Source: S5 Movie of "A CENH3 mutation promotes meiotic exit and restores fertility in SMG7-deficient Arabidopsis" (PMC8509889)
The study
The authors work with Arabidopsis thaliana plants carrying a mutation in the gene for CENH3, the centromeric variant of histone H3, and examine meiosis, mitosis and plant growth in them.

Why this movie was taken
It is part of a live-imaging comparison of dividing root cells in wild type and mutant, with and without the microtubule drug oryzalin. This one is the mutant; the caption mentions no oryzalin. The caption calls the allele cenh3-2, but the text describes cenh3-4, so the label is probably a slip. A single greyscale panel shows a living root tip expressing HTA10:RFP, a histone-based marker of chromatin, so bright objects are nuclei or chromosomes. Confocal microscope, 40x objective, 1 min intervals, 60 frames; the printed clock runs from 0 to 59 min. The printed scale bar reads 8 µm in the first frame and 15 µm in the last, so the scale is uncertain.

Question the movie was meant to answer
How does mitosis proceed in root cells of this mutant, and how long do its phases take?

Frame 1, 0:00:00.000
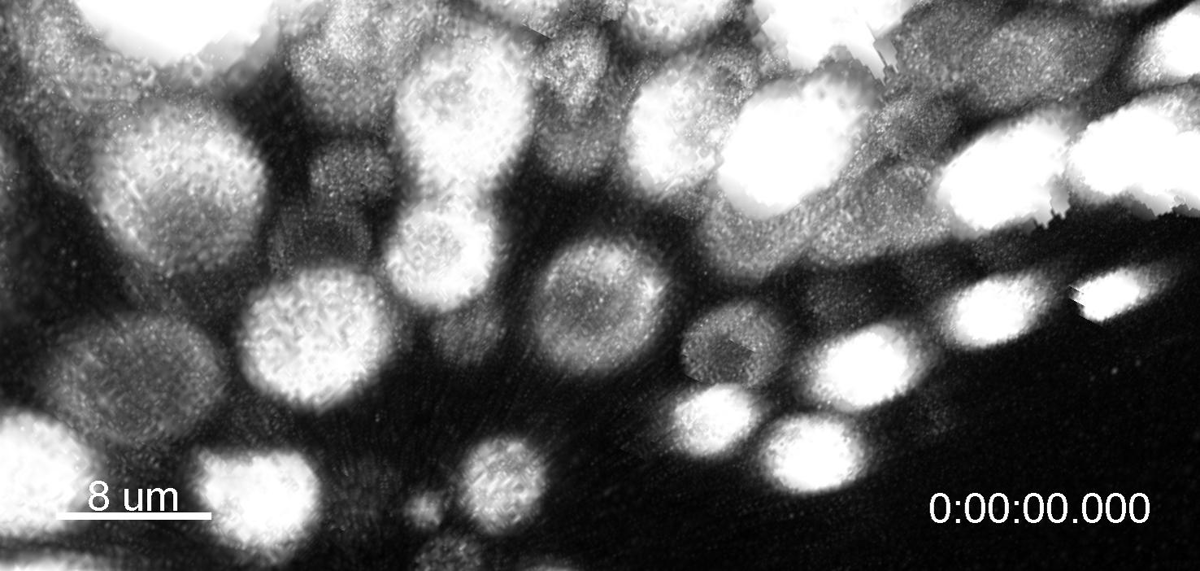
These are cells of a living Arabidopsis root tip, where the meristem keeps the root growing by repeated mitosis. HTA10:RFP, a tagged histone H2A, is built into nucleosomes, so it reports chromatin but not spindles, membranes or walls. In a normal division the chromosomes condense, the nuclear envelope breaks down, and microtubules attach at kinetochores, which assemble on CENH3 nucleosomes. The spindle checkpoint is known to delay anaphase until kinetochores are properly attached. A mutation in CENH3 could weaken kinetochores, so the movie asks whether chromosomes still align and separate here, and whether the time from envelope breakdown to anaphase changes. With no oryzalin mentioned, the spindle should be intact.

At time zero most cells appear to be in interphase: their chromatin fills rounded or oval nuclei with smooth outlines, and several have a darker interior, probably the nucleolus, which contains little histone. Smaller oval nuclei line up along the root's outer edge, probably in a surface cell file or the root cap. One nucleus deeper in the tissue has coarsely mottled chromatin, which could be early condensation or ordinary heterochromatin. I see no definite metaphase plate or separating chromosome sets, although the brightest nuclei are saturated and could hide condensation.

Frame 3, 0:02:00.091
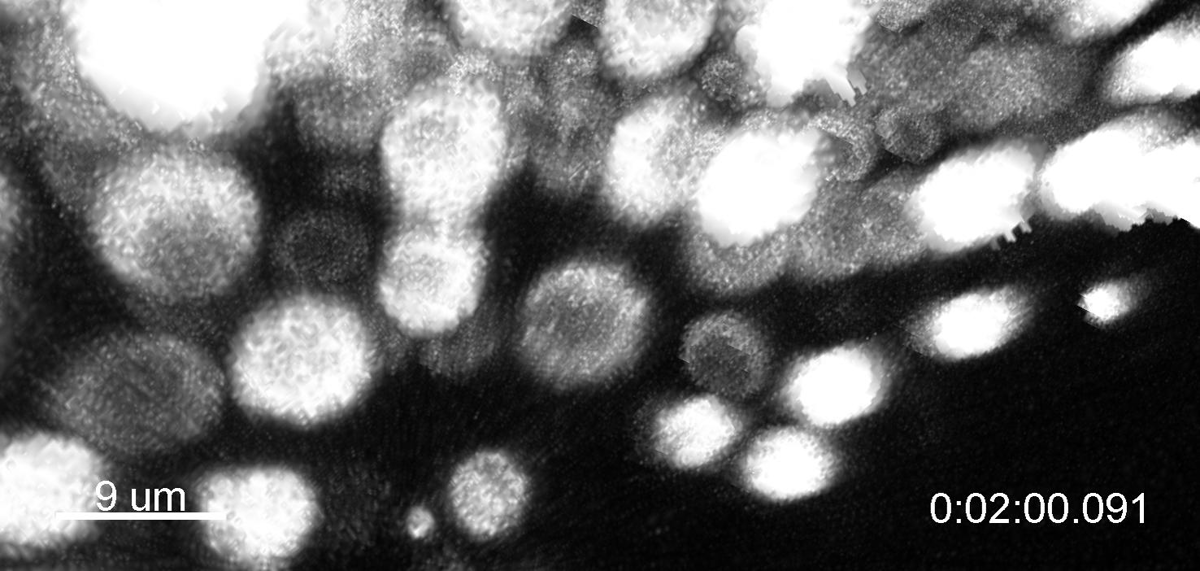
The root cells stay in interphase over these two minutes, and none visibly enters or completes mitosis. The nucleus with coarsely mottled chromatin keeps its texture and smooth round outline, without resolving into condensed threads. That slightly favours ordinary interphase heterochromatin over early condensation, although prophase in plant cells can outlast this interval. The two nuclei lying against each other deeper in the tissue neither separate nor change shape, so they are not an anaphase pair moving apart; they may simply overlap in depth.

In the small nucleus beside the outer file, the histone-poor interior, probably nucleolus, now looks larger, most likely because the focal plane cuts it at a different level. The shared shift and slight shrinkage of nuclei fit a change in view scale plus drift or growth, not chromatin compaction.

A small HTA10:RFP body near a round nucleus becomes more distinct. It could be a micronucleus, which would suggest earlier missegregation, or just the edge of a deeper nucleus.

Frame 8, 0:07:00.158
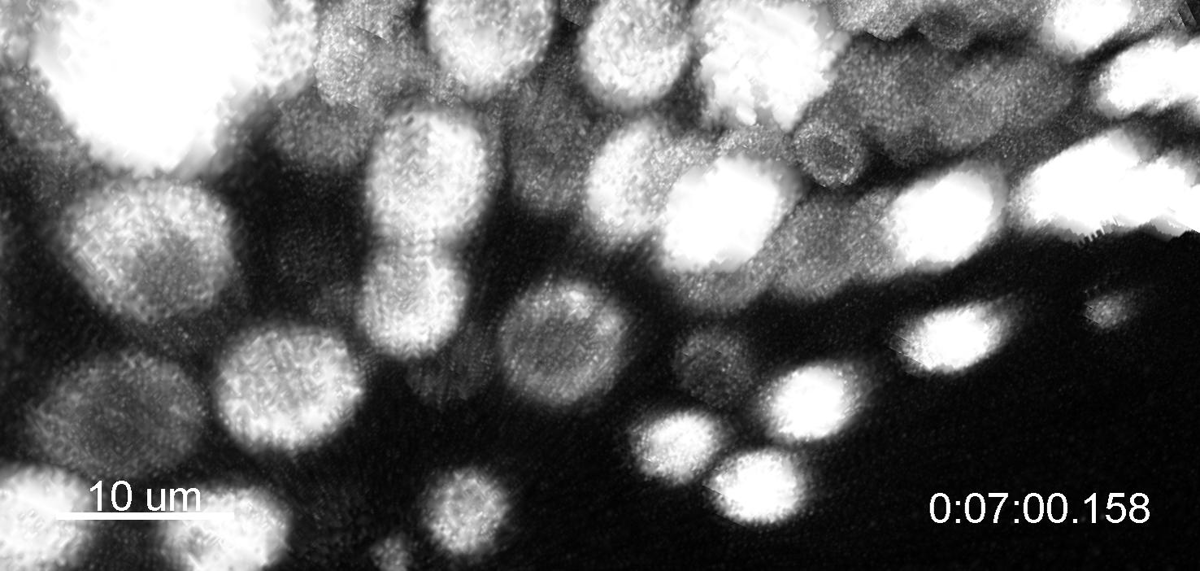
One meristem cell may now be entering prophase, while the others remain interphase-like and no plate or separating set is visible. In its nucleus, lying between the mottled nucleus and the outer file, HTA10:RFP is drawn toward the rim and forms a bright patch there by 4 min that persists at 7 min, leaving a histone-poor interior. Chromatin condensing against the nuclear envelope around a nucleolus would look like this, and the full-sized, round outline says the envelope is still intact.

The mottled nucleus is a weaker candidate. Its HTA10:RFP looks more streaked, with short parallel bands, but similar grain crosses neighbouring nuclei and its contrast is no stronger than theirs, so the bands probably come from image processing rather than condensing threads. The two touching nuclei still have not parted, further evidence against anaphase.

The dim nucleus beside the outer file and the last small nucleus in that file fade progressively, while adjacent nuclei stay bright. They are probably leaving the focal plane rather than losing histone. The possible micronucleus also dims and blurs, so its identity remains unresolved.

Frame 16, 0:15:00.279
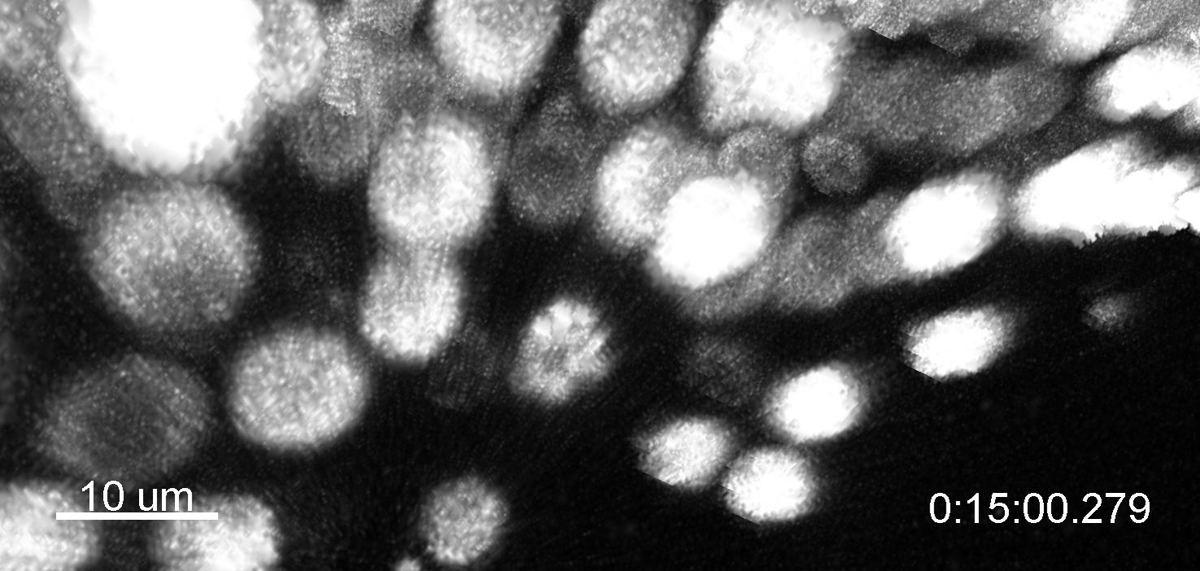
One meristem cell has now entered mitosis, the first clear division event here. The nucleus with rim-concentrated chromatin keeps its full size and round outline through 13 min, with HTA10:RFP in patches around the rim. By 14 min the chromatin has pulled in to a lumpy ring covering about a fifth less area, and by 15 min it is a compact cluster of separate bright clumps with a ragged edge, a third smaller than at 13 min. The nuclear envelope most likely broke down between 13 and 14 min, freeing condensed chromosomes for spindle microtubules to gather them inward: prometaphase. HTA10:RFP does not mark the envelope, so this timing is inferred.

The rim patches present since about 4 min were therefore probably prophase chromosomes lying against the envelope. The mottled nucleus stays round and intact.

The clock for this mitosis can now start. With weakened CENH3 kinetochores, the question is how quickly these chromosomes align.

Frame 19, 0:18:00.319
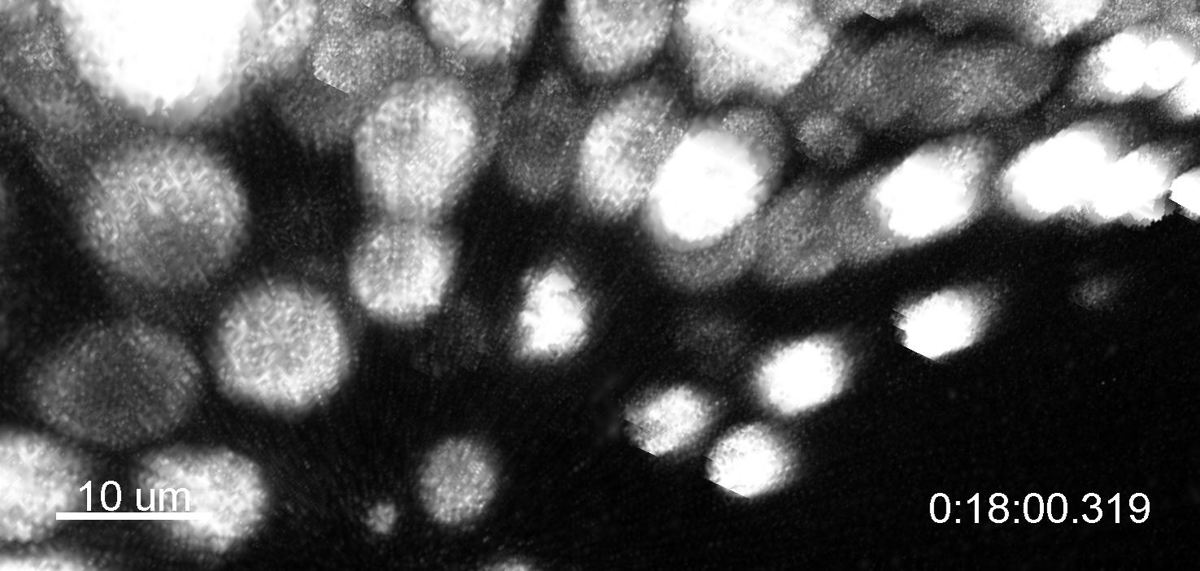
The dividing cell is gathering its chromosomes toward a metaphase plate. At 16 min its HTA10:RFP forms a lumpy rosette around a histone-poor centre. By 17 min the centre has closed into an irregular cluster, and by 18 min the cluster is a narrower, brighter, elongated mass with a few projecting lumps. Spindle microtubules are probably pulling on kinetochores to bring the chromosomes together, with tighter packing concentrating the tagged histone. The open centre may have been space left by the nucleolus or occupied by the early spindle; without a tubulin marker I cannot tell.

The mass is still uneven, so this is late prometaphase or an incomplete plate, and I see no clearly detached chromosome or anaphase split. Congression has come this far about 4–5 min after the inferred envelope breakdown, suggesting that the mutant kinetochores can still support substantial chromosome movement. Any delay would now have to show in the wait for anaphase.

The mottled nucleus remains round and intact, so it has not followed into prometaphase.

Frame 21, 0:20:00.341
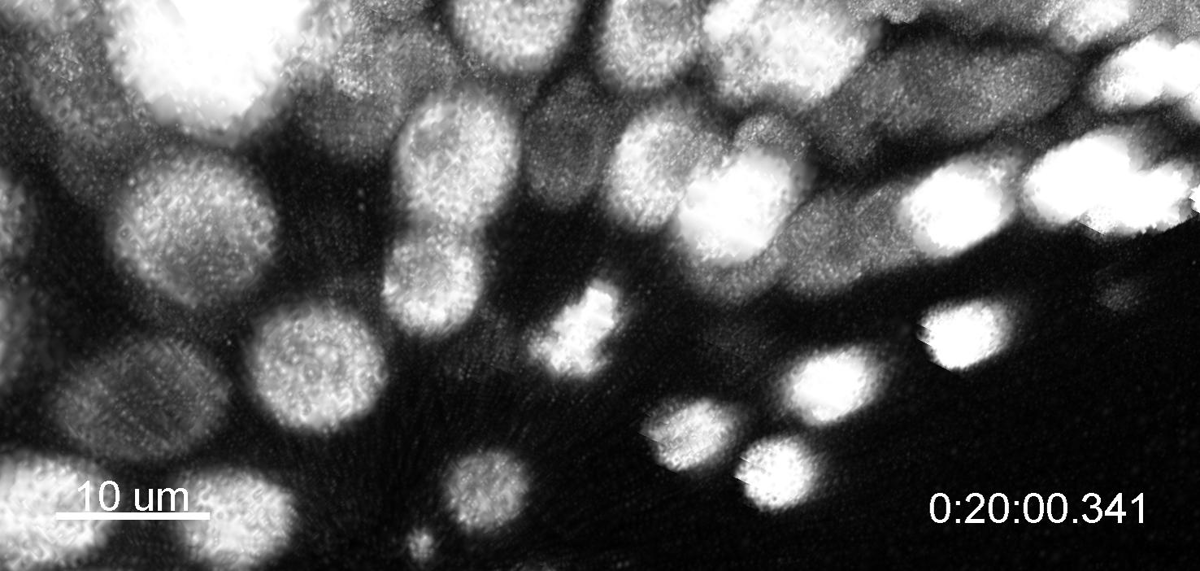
The dividing cell is still aligning its chromosomes and has not entered anaphase. Its HTA10:RFP mass narrows into a stepped bar by 19 min, with a foot of chromatin jutting from one end toward the mottled nucleus. By 20 min the bar is longer and more plate-like, but that end remains broad and lumpy. The bulge probably contains chromosomes not yet fully congressed, or long arms trailing from kinetochores already at the equator; without a centromere marker I cannot separate these.

The bar also tilts noticeably by 20 min while neighbouring nuclei keep their arrangement, so this is more than tissue drift. Spindle rotation could tilt it, as could chromosomes rearranging within the mass or a plate partly turned through the focal plane.

Roughly 6–7 min after the inferred envelope breakdown, the sister chromatids show no separation into two sets. That fits ordinary congression or checkpoint waiting, and does not yet show a mutant delay. The mottled nucleus remains intact.

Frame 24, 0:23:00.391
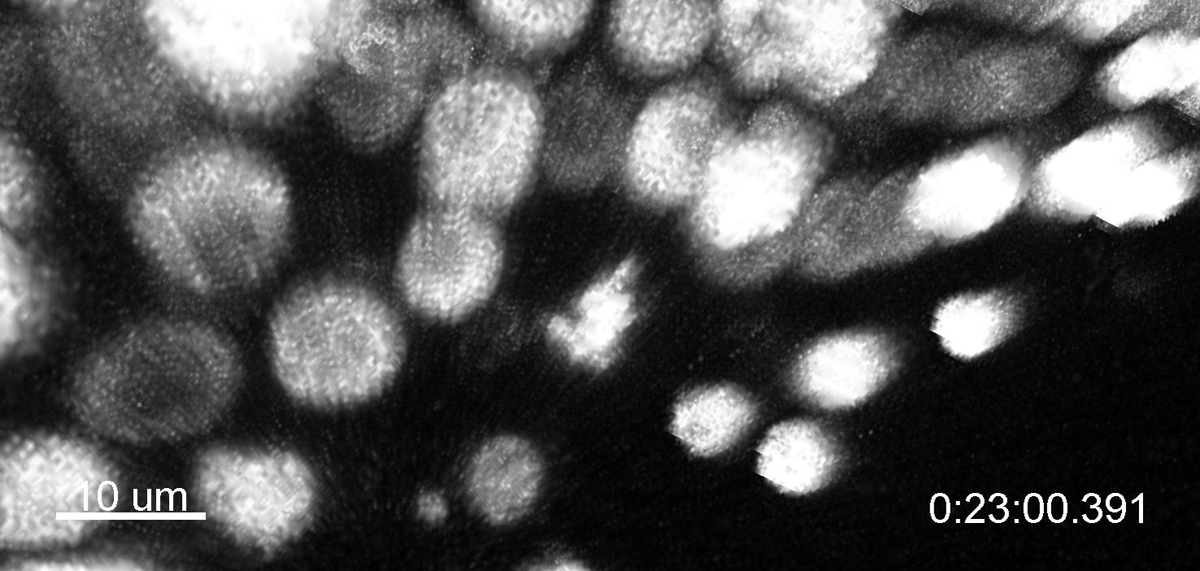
The dividing cell holds its chromosomes in one mass through 23 min without entering anaphase, and the plate is not getting tidier. At 21 min its HTA10:RFP is a stout, lumpy bar. By 22–23 min one end tapers to a ragged tip while the broad end keeps a lump jutting to the side. Chromosomes are therefore probably still shifting on the spindle: some kinetochores may not be stably bi-oriented, or long arms may be swinging out from an aligned plate. Slow rotation of the plate through the focal plane could also expose its edge unevenly. No gap runs along the mass, so I see no sister separation.

This is roughly 9–10 min after the inferred envelope breakdown. Persistent unevenness would suit weakened kinetochores holding the checkpoint on, but unevenness alone is weak evidence: in the wild-type movie a chromosome clump sits well off the forming plate for about four minutes before joining it, and that plate is compact 8–9 min after breakdown.

The mottled nucleus remains round and intact. Darker interiors in the larger nuclei nearby probably reflect focal sections through nucleoli.

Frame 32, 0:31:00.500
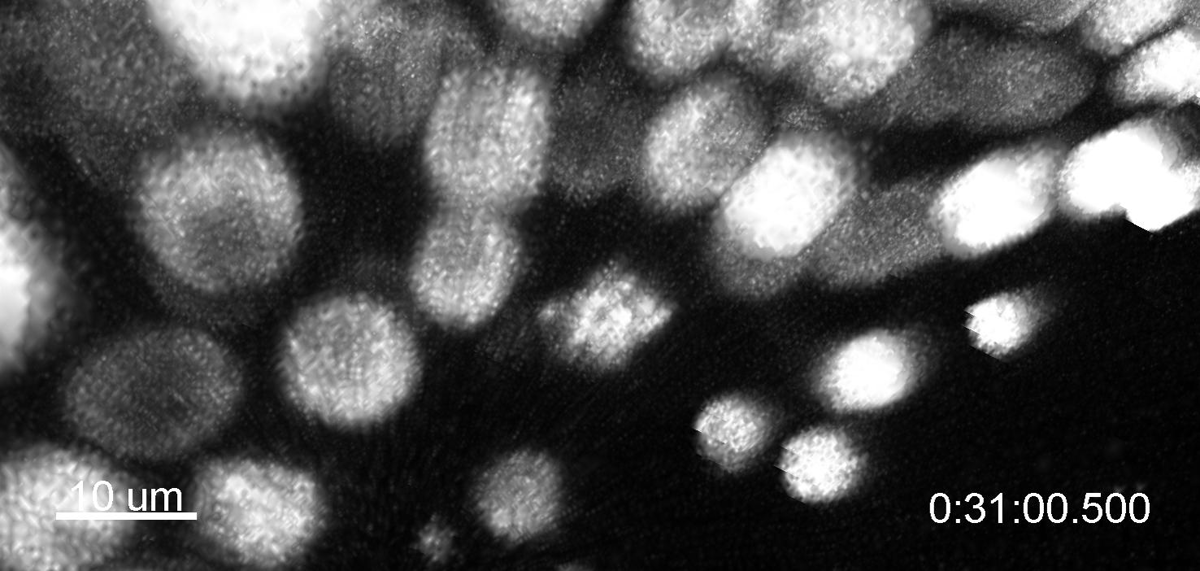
The dividing cell holds its chromosomes at the plate until about 28–29 min, then they spread apart, probably the start of anaphase. Dimmer lumps still hang on the flank facing the mottled nucleus at 24–27 min, and only at 28 min is the HTA10:RFP bar at its most compact, so fairly good alignment comes late. A lump juts from that flank again at 29 min, lumps project from both flanks at 30 min, and by 31 min the mass is a broader, dimmer diamond with points directed across the former plate.

Spreading along the expected spindle axis fits cohesin cleavage and the first poleward pull on sister chromatids. However, no clear gap divides two sets yet; a plate turning its face toward us, or chromosomes slipping out of alignment, could look similar. Two opposed groups moving apart would settle it.

If this is anaphase onset, it comes roughly 16–18 min after the inferred envelope breakdown. Two cells in the wild-type movie go from breakdown to the same broadening in about 10–12 min. A longer checkpoint wait in the mutant would fit: in meiosis, the checkpoint protein BMF3 is known to stay longer on cenh3-4 centromeres, which hold less CENH3 (PMC11023694). One mutant cell cannot establish a delay. The mottled nucleus stays intact.

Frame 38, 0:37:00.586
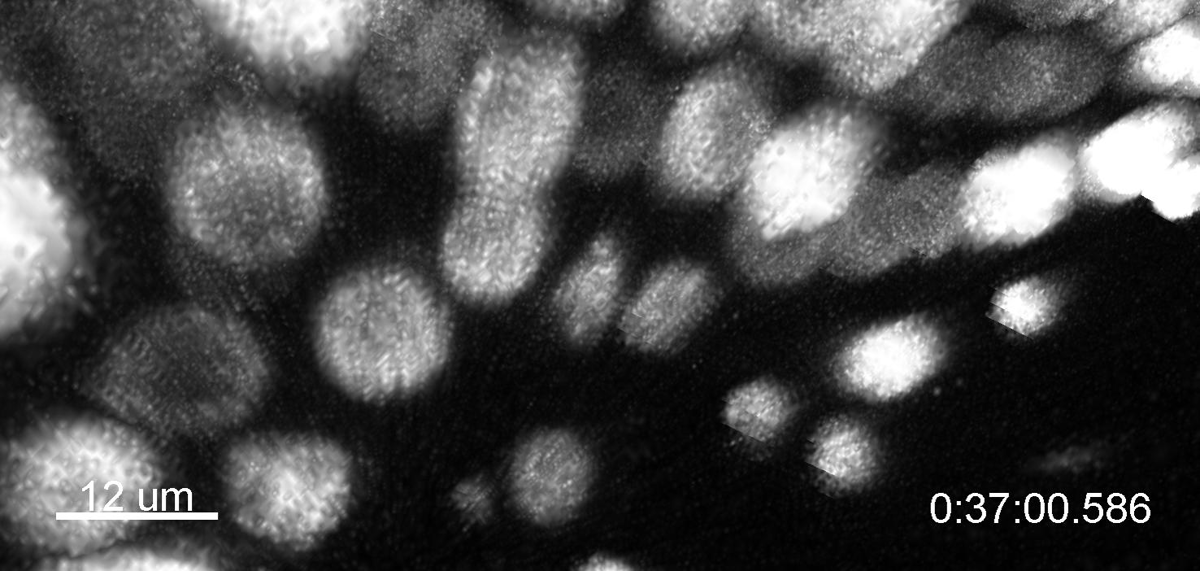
The dividing cell has separated its sister chromatids into two sets, confirming that the spreading at 30–31 min was anaphase rather than a turning plate. At 32 min the HTA10:RFP mass is a wide, ragged cluster with projecting arms, and one small bright clump sits apart at its edge, near the former equator, as a late-moving chromosome or a long trailing arm would. By 33 min the chromatin resolves into two lumpy groups still touching, with no separate clump, so that material has probably joined a set. By 34 min a dark gap parts them. After separase cuts cohesin, kinetochore microtubules probably pull the sisters poleward, so even these mutant kinetochores can drive separation within 3–4 min. In the wild-type movie, two cells pass from broadened plate to clear gap in about one minute, though a tilted spindle here could hide an early gap.

After 35 min the sets move no farther apart in this view, and by 37 min they are two smoother ovals of similar size, slightly closer together. This suggests poleward movement has ended and telophase has begun, with envelopes probably reforming and a phragmoplast building the new wall between them, though neither is labelled.

I see no persistent bridge or laggard, but loss of a single chromosome could escape notice.

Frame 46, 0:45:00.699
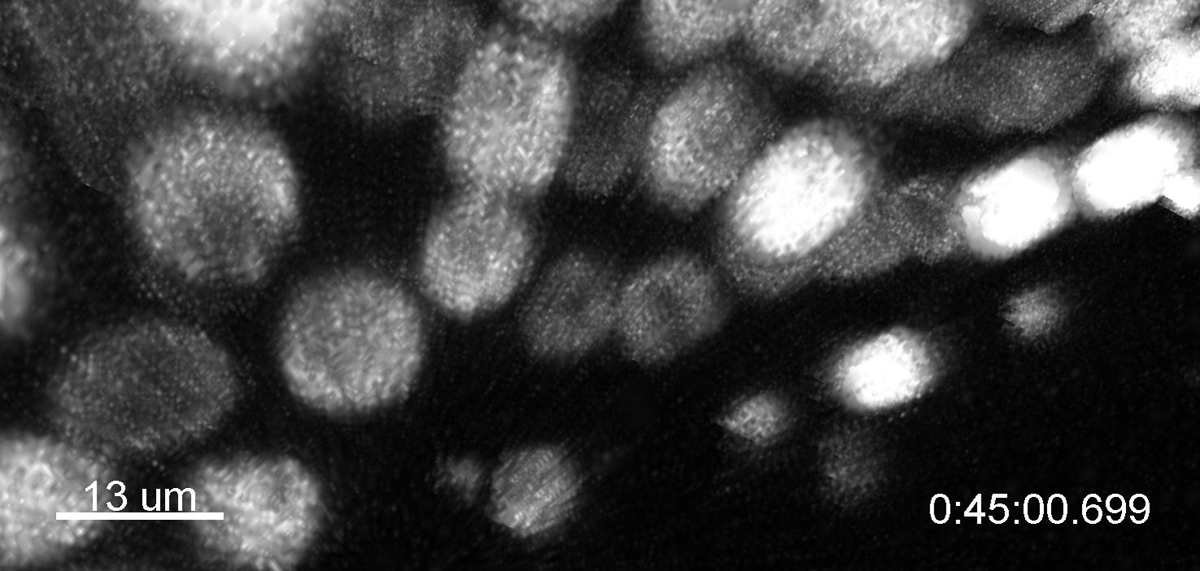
The dividing cell is leaving mitosis: its two daughter nuclei are rebuilding as their chromosomes decondense. At 37–38 min they are narrow ovals. By 40–42 min they are broader and dimmer, and by 45 min they are rounded, having widened along the division axis far more than neighbouring nuclei. Reformed envelopes importing protein would probably swell them, spreading HTA10:RFP through a larger volume, though a focus change may add to the dimming. The histone-poor centre in the daughter nearer the outer file, clearest at 42–45 min, is probably a reforming nucleolus.

The daughters nearly touch around 40–41 min, then sit farther apart by 45 min; nuclear movement or a shifting focal plane could explain this. Their similar size and lack of a visible micronucleus argue against gross missegregation, but not single-chromosome loss. Interphase-like nuclei thus return about 11–15 min after anaphase onset.

The small HTA10:RFP body beside another round nucleus sharpens at 40–44 min, then fades, so it remains only a possible micronucleus.

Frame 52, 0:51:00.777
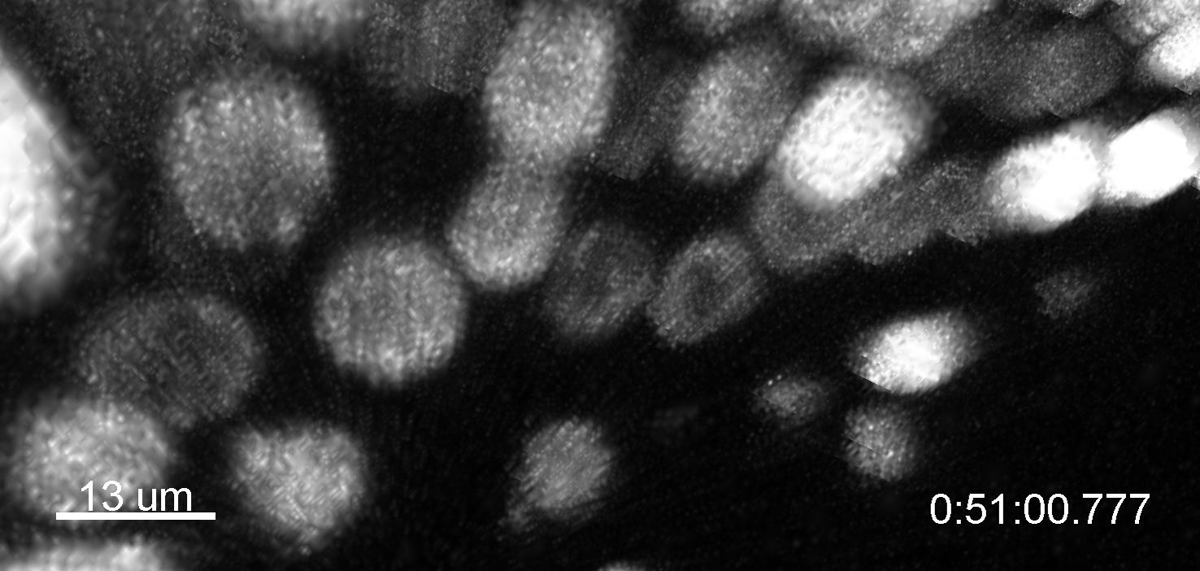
The divided cell's two daughters are settling into early interphase, with nuclei still rebuilding about 20 min after anaphase onset. They remain rounded, similar in size and dim. In the daughter nearer the outer file, HTA10:RFP now forms a distinct ring around a histone-poor centre, and the other daughter has a similar but less sharply bounded dim centre, strengthening the case for nucleoli reforming in both. The daughters also sit slightly farther apart, with a dark gap visible from about 48 min. Nuclei probably move away from the new wall, though the wall is unlabelled and a focal shift could contribute. No chromatin bridge or fragment appears between them.

The small HTA10:RFP body sharpens at 47–50 min and swings around its round neighbour, nearly touching it by 50 min and fading at 51 min, while other nuclei keep their arrangement. That weakens the idea of a fixed deeper nucleus edge and favours a separate, mobile body, perhaps a micronucleus from an earlier missegregation, although its cell and origin remain unknown.

No other cell visibly enters mitosis, and the mottled nucleus stays intact.

